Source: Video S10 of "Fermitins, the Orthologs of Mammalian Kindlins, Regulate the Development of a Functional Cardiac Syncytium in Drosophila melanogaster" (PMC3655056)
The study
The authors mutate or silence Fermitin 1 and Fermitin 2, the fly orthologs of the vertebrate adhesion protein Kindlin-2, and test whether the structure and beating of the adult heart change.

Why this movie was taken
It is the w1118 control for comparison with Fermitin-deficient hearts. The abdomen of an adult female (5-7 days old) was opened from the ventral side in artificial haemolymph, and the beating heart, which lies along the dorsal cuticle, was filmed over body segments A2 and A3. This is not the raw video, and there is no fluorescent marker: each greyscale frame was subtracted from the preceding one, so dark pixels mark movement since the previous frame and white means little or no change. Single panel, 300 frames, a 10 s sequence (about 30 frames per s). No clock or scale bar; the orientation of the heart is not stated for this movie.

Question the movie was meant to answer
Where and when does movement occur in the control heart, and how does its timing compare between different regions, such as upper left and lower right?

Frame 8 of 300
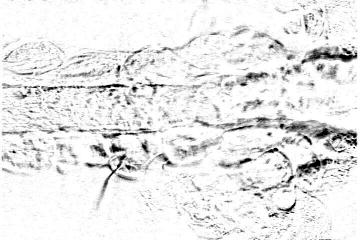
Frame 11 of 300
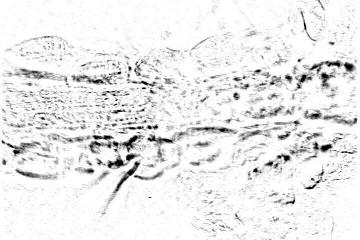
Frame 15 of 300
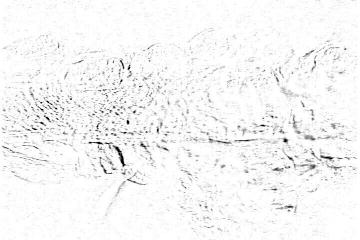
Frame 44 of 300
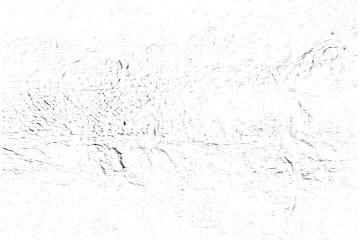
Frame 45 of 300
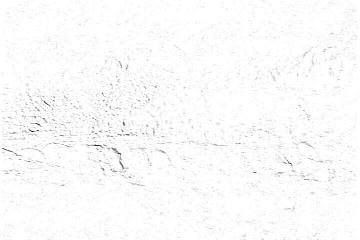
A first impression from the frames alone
Control heart contracts almost together but relaxes in a clearly staggered order. Seen: in systole (frames 8, 49, 77, 105, 133) wall movement is present at both ends within about a frame. In relaxation (frames 53, 81, 109, 137) the left walls have faded or are fading while the right walls are still moving strongly. The pattern recurs beat after beat. Known: excitation spreads between coupled cardiomyocytes. Inference: activation is fast, and regional differences in calcium removal, load or filling stretch out relaxation. This matters for the paper's comparison, because an intact w1118 heart already has a regional timing difference. Asynchrony in Fermitin-deficient hearts therefore needs separate contraction and relaxation lags.

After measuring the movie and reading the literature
One heart wall relaxes late in this fly
In all 19 measured beats of one control fly heart, the right side began to contract about 25-35 thousandths of a second after the left edge but reopened about 75 thousandths after it, mostly because one wall stayed in longer; none of four other hearts showed a comparably large delay in overall width.

The tests that would show a cause (calcium imaging, faster film, many control hearts, axial-motion correction) could not be run. What follows is a timing description of one heart.

A fly heart is a tube whose two rows of muscle cells squeeze nearly together. The first reader saw this control heart contract almost at once but relax left first, right later. That holds for this heart, but mostly for one wall.

The movement movie is a poor ruler: it records mainly brightening, and whole-quadrant darkness even gives the opposite order for upper left against upper right. Wall boxes in the reader's frames do show the contrast: upper left halves in frames 53, 81, 109 and 137 while upper right is at its height. Video S9 is the raw film of the same heart, so I measured wall motion there by optical flow.

From the left edge to about two-thirds across, half-contraction is 0.69 frame late (about 23 ms) and half-relaxation 2.19 frames late (about 73 ms), with the longer lag on relaxation in 19 of 19 beats. The upper wall carries it (0.63 to 2.97 frames); the facing lower wall barely does (0.91 to 1.18). The upper wall's delay begins inside the left half and then plateaus, and further right relaxation is more uniform than contraction. Usable upper-wall templates agree in direction; several other windows failed, and an image-similarity test was uninformative.

In four other hearts, none matches this in overall width: three show no consistent excess and one a smaller excess at one pair of positions. Smaller single-wall excess appears in three of the four, on differing walls, sometimes at low amplitude or at only one pair of positions. So relaxation heterogeneity between walls may be common, but a general left-to-right stagger is not supported.

The best explanation is a local mechanical hold on the upper wall, by attached cells or muscle or tube displacement. This is inferred. Late-relaxing cells in the upper row remain possible, and nothing here measures calcium, load or filling.

The paper reports one R2 between quadrants, 0.81 or about 0.62 in controls; this movie gives 0.72. It does not separate the phases. The nearest opened work tracks contraction and relaxation at one heart position (PMC5362267); the axial and facing-wall comparison is what is left as new. Alary muscle mechanics are reviewed in PMC10822924.

Limits: 30 frames per second, uncorrected axial motion, one heart, unknown orientation.

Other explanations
1. Intrinsic late relaxation (calcium removal, action potential length) in some cells of the upper row. For: every beat, and smaller single-wall excess in 3 of 4 other hearts. Against: the facing lower wall shows little excess (0.11-0.27 frame); no diameter effect of this size in 0 of 4 others. No calcium data. Likelihood 0.25.
2. Load or filling from the left end reopening first. For: left reopens first. Against: pressure should act on both walls unless one is stiffer. Untested. Likelihood 0.1.
3. Imaging or flow artefact: one-sided subtraction, uncorrected axial motion, out-of-plane change, failed template windows, uninformative similarity test. Against: raw M-modes, flow and the usable upper-wall templates agree. Likelihood 0.15.

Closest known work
Nearest opened: PMC5362267 (passages) tracks fly heart walls and separates contraction from relaxation, at one position by the second-chamber valve; ageing impairs relaxation. Left as new: comparison of the two lags along the axis and between facing walls, in one heart.
PMC3655056 (source, passages): same heart, quadrant R2, no phase-specific lag.
PMC10822924 (passages): alary muscles attach to the heart; active or passive role in the beat unresolved. Makes a mechanical cause plausible; no axial timing seen.
PMC2944847 (abstract only): wave-like mosquito heart contractions in both directions; no relaxation lag in what was shown.

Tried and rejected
Quadrant darkness timing: sign depends on threshold and region, and UL/UR goes against the claim. Image similarity to diastole: dominated by slow late change. Lower-wall templates and upper windows at x=60, 190, 290: unusable. Duplicate frames: none in the movement movie, S9, S1 or S5. Frame jump at 28: beat excluded. Anterior/posterior direction not established. Searches gave no paper on axial relaxation lag; they cover titles and abstracts of open papers only.

